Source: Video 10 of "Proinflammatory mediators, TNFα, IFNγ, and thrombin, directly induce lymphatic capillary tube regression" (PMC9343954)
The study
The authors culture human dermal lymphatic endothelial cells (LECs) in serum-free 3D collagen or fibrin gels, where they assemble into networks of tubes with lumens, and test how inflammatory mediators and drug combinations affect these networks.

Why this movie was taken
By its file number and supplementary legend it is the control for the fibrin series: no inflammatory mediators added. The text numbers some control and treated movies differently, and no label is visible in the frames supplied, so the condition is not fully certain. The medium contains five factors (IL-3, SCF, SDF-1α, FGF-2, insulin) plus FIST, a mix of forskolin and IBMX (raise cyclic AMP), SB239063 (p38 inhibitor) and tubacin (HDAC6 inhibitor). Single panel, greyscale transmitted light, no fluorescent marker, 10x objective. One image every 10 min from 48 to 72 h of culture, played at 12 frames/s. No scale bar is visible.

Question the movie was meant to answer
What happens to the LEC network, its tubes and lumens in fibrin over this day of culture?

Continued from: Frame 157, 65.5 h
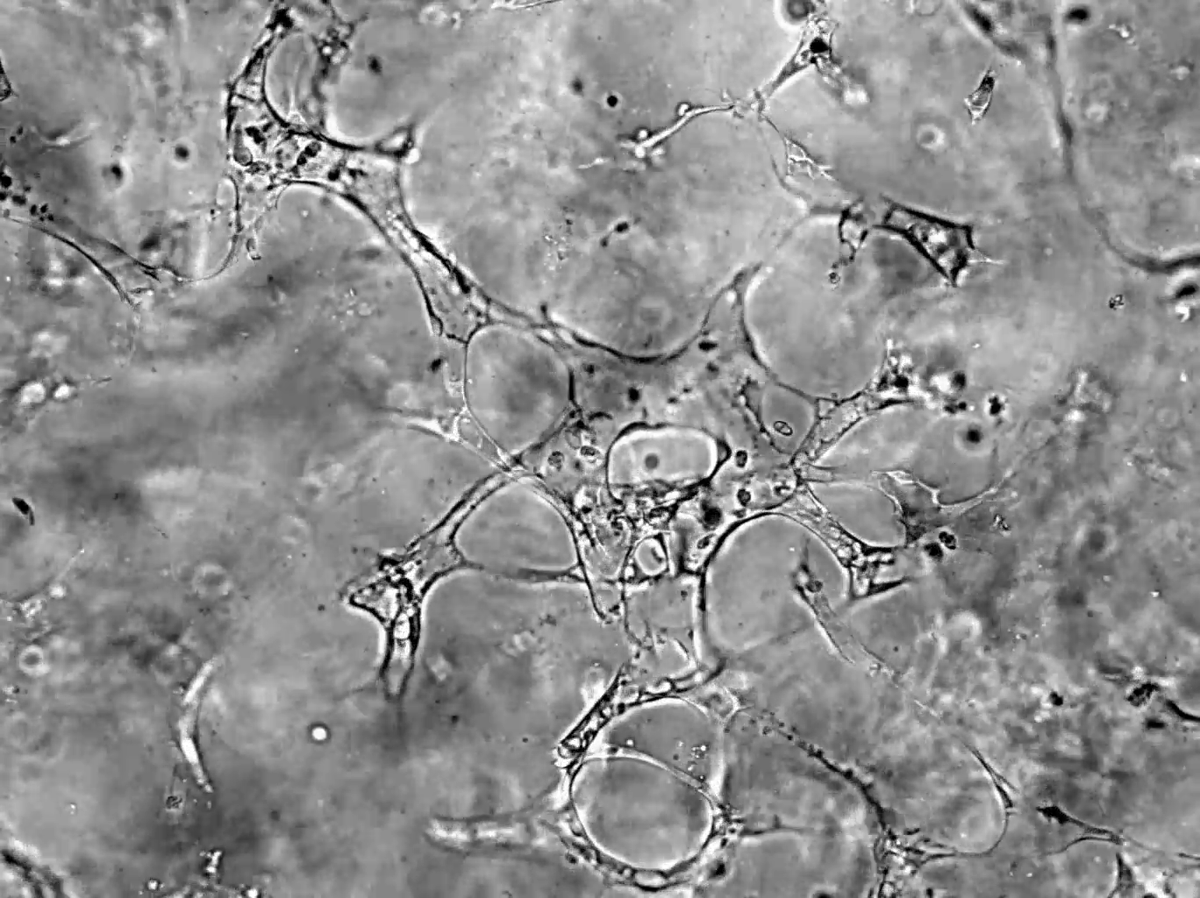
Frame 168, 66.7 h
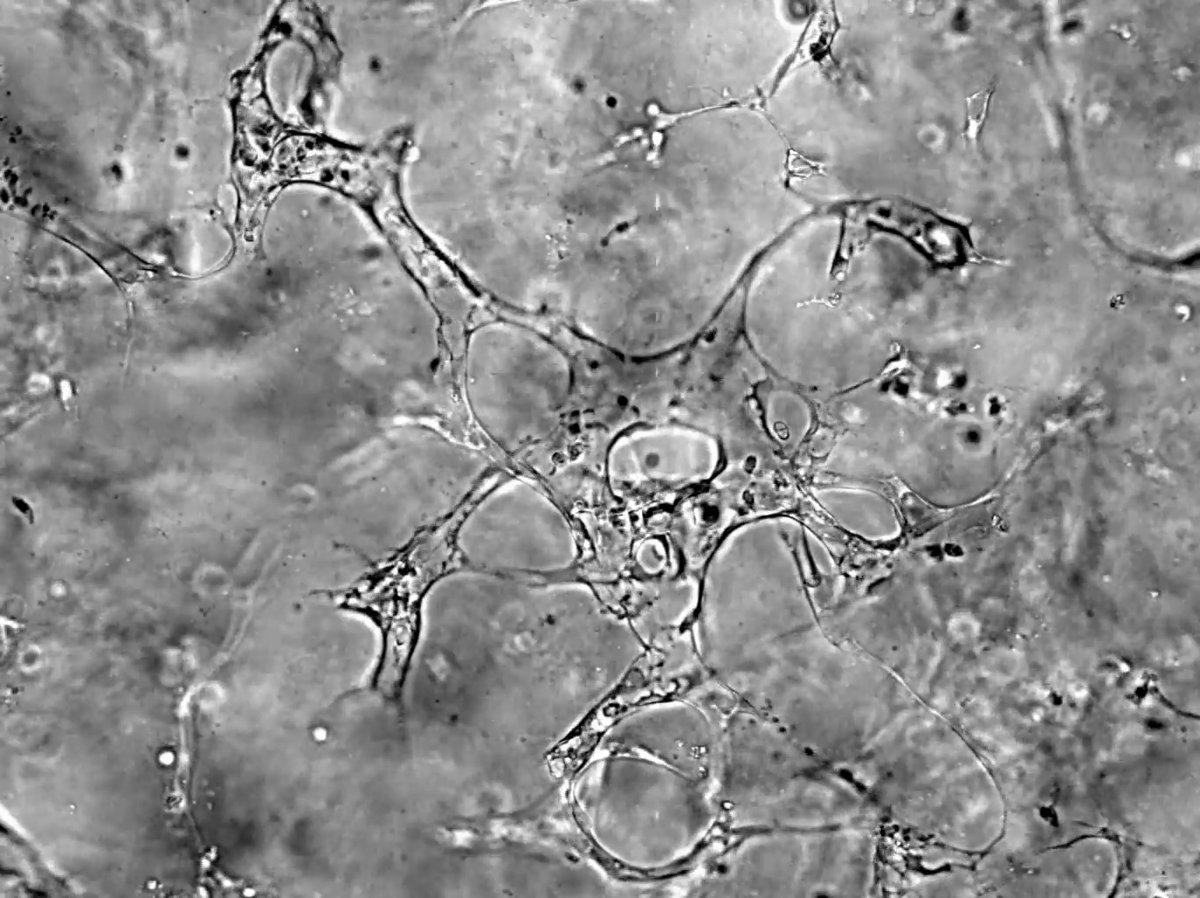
The network restores long-range links on its right side while its cells abandon neighbouring branches. The lower-right trunk's leading cell reaches the rim of the space beneath the triangular junction by about 65.9 h and gathers its thicker part there. By 66.4 h only a thin, taut thread runs back to the trunk. This looks like a cell migrating onto the junction with its tail still attached, so the link is a trailing process rather than a tube. Beside it, cells draw the small pale space into a smooth, closed oval by 66.2 h, while the broad branch above shrinks from 66.2 h to a lacy stub, consistent with retraction.

The hub's spike becomes firmly continuous with the right-hand arch cell between 66.5 and 66.7 h. The lost limb was therefore temporary, or partly out of focus. The bottom loop sends its straight strand to the lower-right group as the beaded branch breaks into fragments. The hub-to-loop strand I called firm tapers to a thread by 66.7 h. At lower left, the brighter spindle cell extends long processes both ways, and the lower one appears to meet the cells at the bottom edge by about 66.4–66.7 h. The largest hub space persists.

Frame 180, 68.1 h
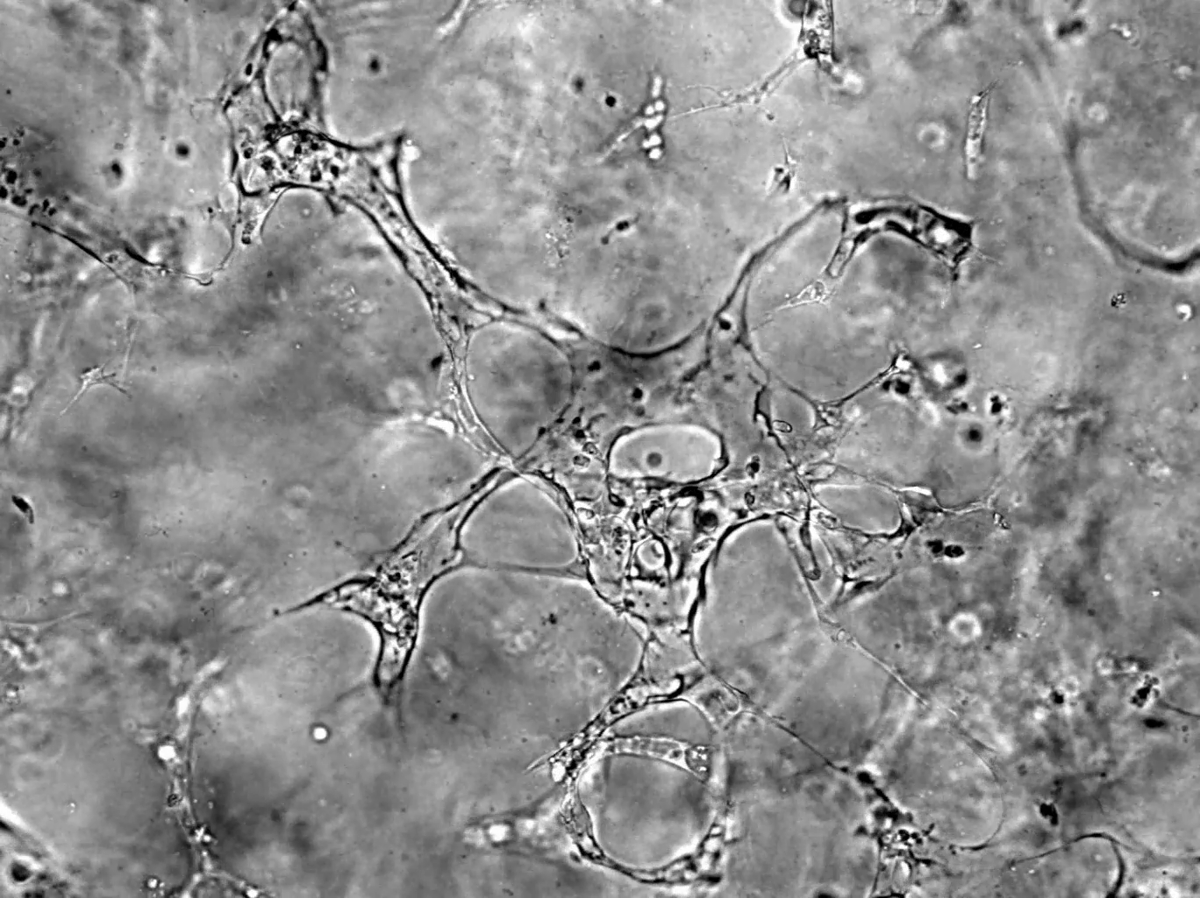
The network firms up the link below its hub while its cells trade thin connections farther out. By 68.1 h two limbs again descend to the bottom loop, enclosing a space, so the weakening I noted was temporary. Within the loop, a thin arc becomes a double-edged, granular band, probably a cell spreading across it. The diagonal route to the lower-right group, which I had described as fragmented, becomes continuous from about 67.2 h as the straight strand below fades, suggesting that tension or cytoplasm shifted between them.

At the top, the sprout's triangular foot separates from the arch and shrinks to an isolated spiky remnant, consistent with retraction or cell breakage. The arch cell sends a side process back toward its hub limb. The thread to the lower-right trunk becomes beaded and faint, though part may be leaving focus.

At lower left, the branch extends a tapered tip toward the spindle cell, which keeps its lower link to the cells at the bottom edge; tip and spindle show no clear junction. The upper-left trunk and largest hub space persist.

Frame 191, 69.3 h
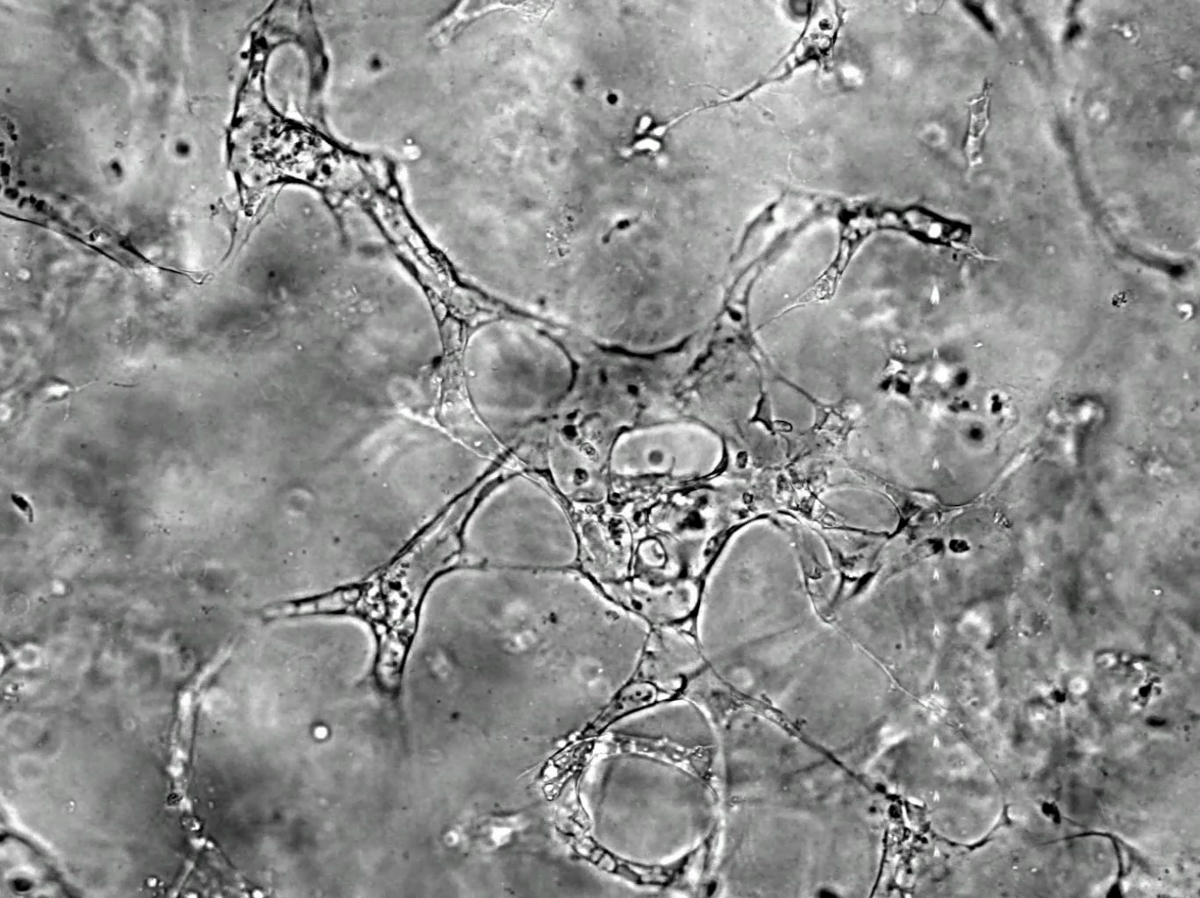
The network strengthens the route over its right-hand arch while its cells probe new links beyond it. From about 68.9 h, the arch's limb to the hub gains a second, outer edge, and by 69.3 h it is a broad double-edged band. A cell has probably spread along the limb, although paired edges do not prove a lumen. The spiky remnant above vanishes by about 68.6 h and may have rejoined the arch. The arch cell's side process narrows into its thread to this limb, keeping a small loop closed.

Beside the triangular junction, the stellate cell withdraws its outward process by about 68.5 h, whereas the neighbouring cell's process reaches toward an out-of-focus cell farther right, most clearly from 68.9 h.

The diagonal route to the lower-right group persists and thickens, and the thread I called beaded and faint becomes traceable again, so some of that loss was probably focus. At lower left, the tapered tip becomes a broader, double-edged process. The largest hub space persists.

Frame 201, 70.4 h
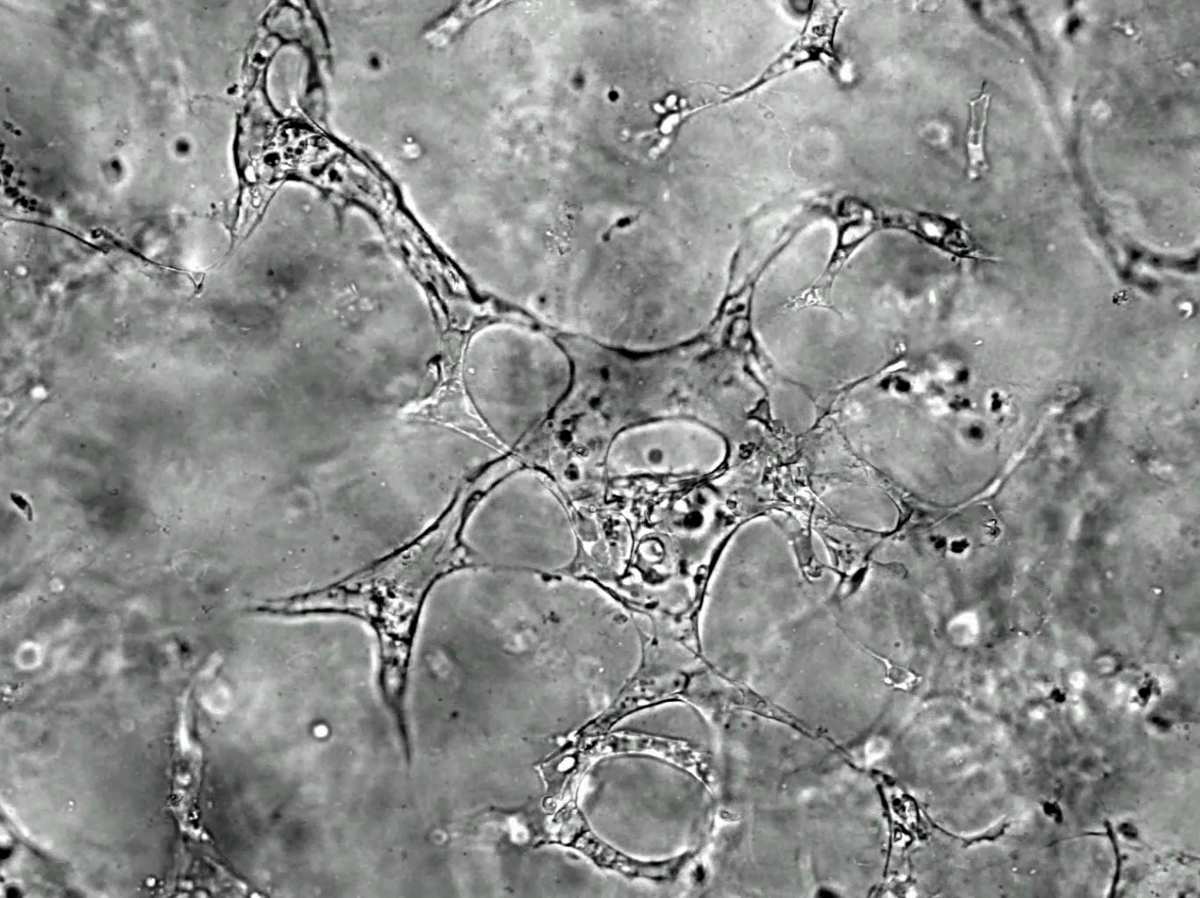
The network keeps its hub while its cells give up two thin outer links and probe elsewhere. The thread from the hanging process to the lower-right trunk loses its far end by 69.5 h. Its frayed tip then draws back into a small bulb by 70.4 h, with a faint thread behind, consistent with actomyosin retraction after adhesion fails; the link I called traceable again has therefore not lasted. The arch cell's side process also releases the hub limb and ends in a small fanned foot, opening the little loop.

The stellate cell extends a new outward process by 70.4 h, so its earlier withdrawal was temporary, and its neighbour's process still reaches toward the cell farther right. At lower left, one limb lengthens into a fine taper, though focus may add to this, while the double-edged process narrows again.

In the hub, the largest space rounds from boxy to oval, whereas the lowest small space loses its outline. Cells may be rearranging or its walls leaving focus, so it was not a demonstrably stable lumen.

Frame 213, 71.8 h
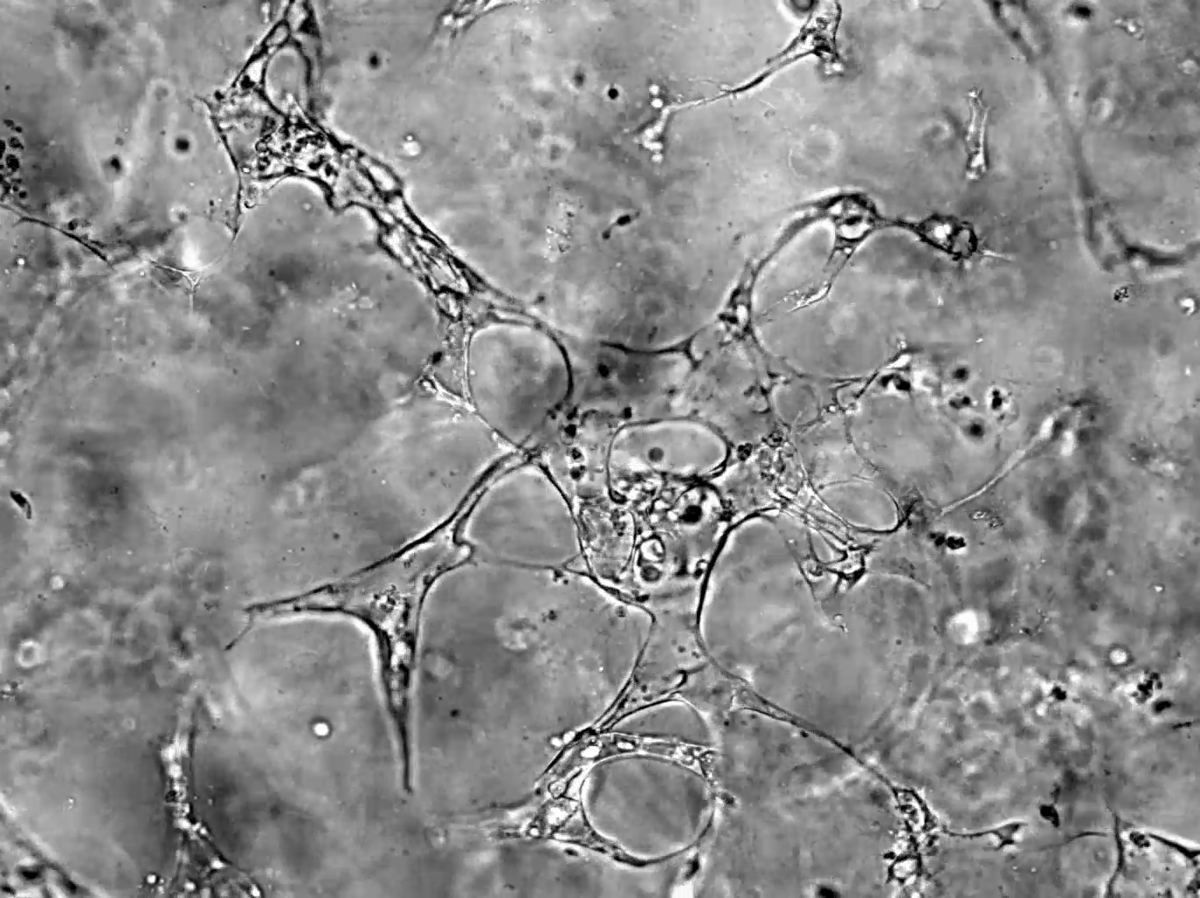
The network ends the day with its main frame intact, while its cells still reshape branches instead of settling into uniform tubes. The right-hand arch's limb, which I described as broad and double-edged, draws in its outer edge after about 70.9 h and becomes a narrower cord, so that widening did not last. The arch cell's outer end rounds up by 71.8 h but keeps a fine spike, consistent with local contraction.

Below the triangular junction, the retracting thread keeps shortening and its distant bulb is gone. The process toward the cell farther right straightens from 70.7 h, probably under tension.

At the upper-left node, cells spread outward from about 71.1 h, and the trunk becomes a lattice of small pale compartments, arguing against one continuous open tube. The lower-left limb lengthens downward, and the diagonal route firms into a smooth continuation of the hub's lower limb. The main hub spaces and bottom loop persist, but this focal plane cannot show whether they are lumens.

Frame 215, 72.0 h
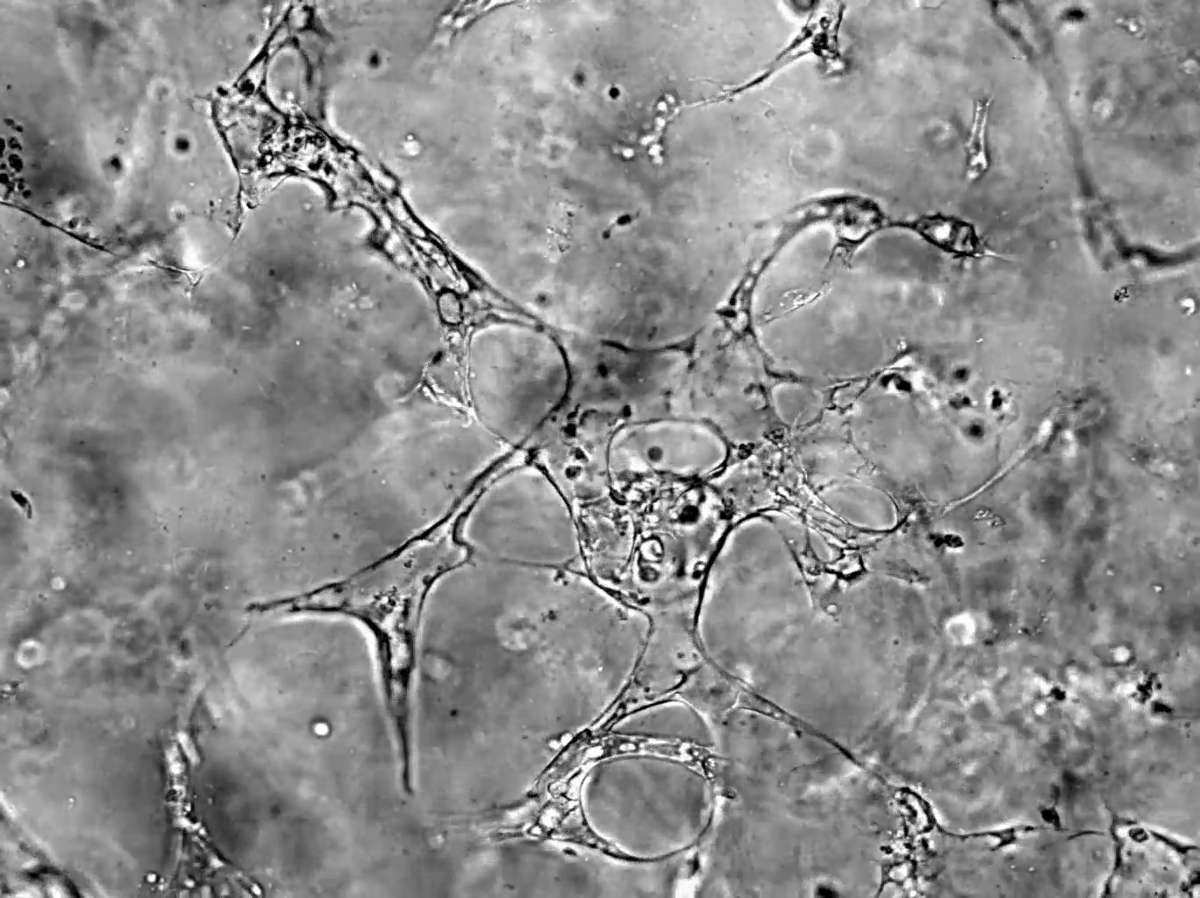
The network reaches the end of the day still exchanging thin links around a persistent frame. Nearly all the change comes in the last frame step. The right-hand arch cell draws its side process into a short stub, leaving the fanned foot as a pale, separate remnant, so the cell probably retracted while the foot stayed anchored to fibrin. Its outer end lengthens again, making the rounding I noted temporary. The top sprout's tip stays beaded, as it has been for hours, so this collapsed process is neither regrowing nor being cleared. The lower-right group's process now appears continuous with the cell beyond it, a contact of unproven strength.

In the upper-left trunk, one small compartment gains a clear oval rim, perhaps a vacuole or local lumen. The large hub spaces and bottom loop persist. Over the day, then, cells maintained the network by continual turnover, without visibly forming one uniform, open tube in this plane.

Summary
Lymphatic endothelial cells maintain this fibrin network by continual remodelling: protrusions find partners, adhesions hold or fail, and contractility probably retracts what fails. From 48 h, the branched network turned over mostly at its thin links. The right-hand branch snapped near 53.5 h, and its far arc was gone by about 56 h. Some turnover was whole cells moving: at lower left a forked cell left the bottom-edge cells by about 59 h and migrated out of view by about 63.7 h. Cells closed an oval loop beside the triangular junction by 59.9 h, and a lower-left side sprout became a lasting, though later thin, cord by about 64 h. The lower-right trunk's link to that junction broke and re-formed repeatedly. It was rebuilt around 65–66 h, probably as a cell migrated up it trailing a thread, and failed by about 69.6 h, while the diagonal route from below the hub firmed by 71.8 h. Several left-side loops had reduced to a thread by 72 h. The hub, meanwhile, became a broader body with smooth, concave margins, continuing through a widened neck to the bottom loop. My repeated "persists" for the largest hub space was incomplete: it stayed open at nearly the same width but lost about 40% of its height, mostly between about 58 and 64.5 h. Overall, the periphery was pruned and the centre consolidated.

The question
The movie answers this partly. It clearly shows that the network survives the day without general collapse: the hub, upper-left trunk, lower-left branch and bottom loop are present at 48.0 and 72.0 h, while 54.4, 60.4 and 66.7 h show links lost and regained. Lumens remain unresolved. Paired edges in the upper-left trunk at 54.4 and 72.0 h and the broad hub and neck at 72.0 h fit tubes, but one transmitted-light plane cannot distinguish lumen, flattened cell sheet and enclosed fibrin. The legend lists this as the fibrin control, but with no label in the frames and no treated movie beside it, inflammatory effects cannot be judged.

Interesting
First, the largest hub space flattens as the surrounding hub broadens, while a dark body inside it moves only with the slow drift of the whole field. The space may be a fibrin island being eroded or squeezed, with the true lumen in the body around it. Confidence is low to moderate, since the body could be debris at another depth. Labelled fibrin, confocal sections and dye microinjection would test this.

Second, cells often rebuild lost links along nearly the same route, including the arch limb, the lower-left foot and the lower-right trunk's path to the junction. Retraction threads, aligned fibrin or proteolytic channels may guide them. Confidence is moderate for the recurrence, low for the mechanism; image labelled fibrin, inhibit proteolysis, or laser-cut threads.

Third, dark granular bodies become prominent in the hub, especially at 66.7 and 72.0 h. They could be dying cells, vacuoles or debris shed into a lumen. Confidence is low; caspase and membrane-integrity dyes with membrane-labelled cells would separate these.

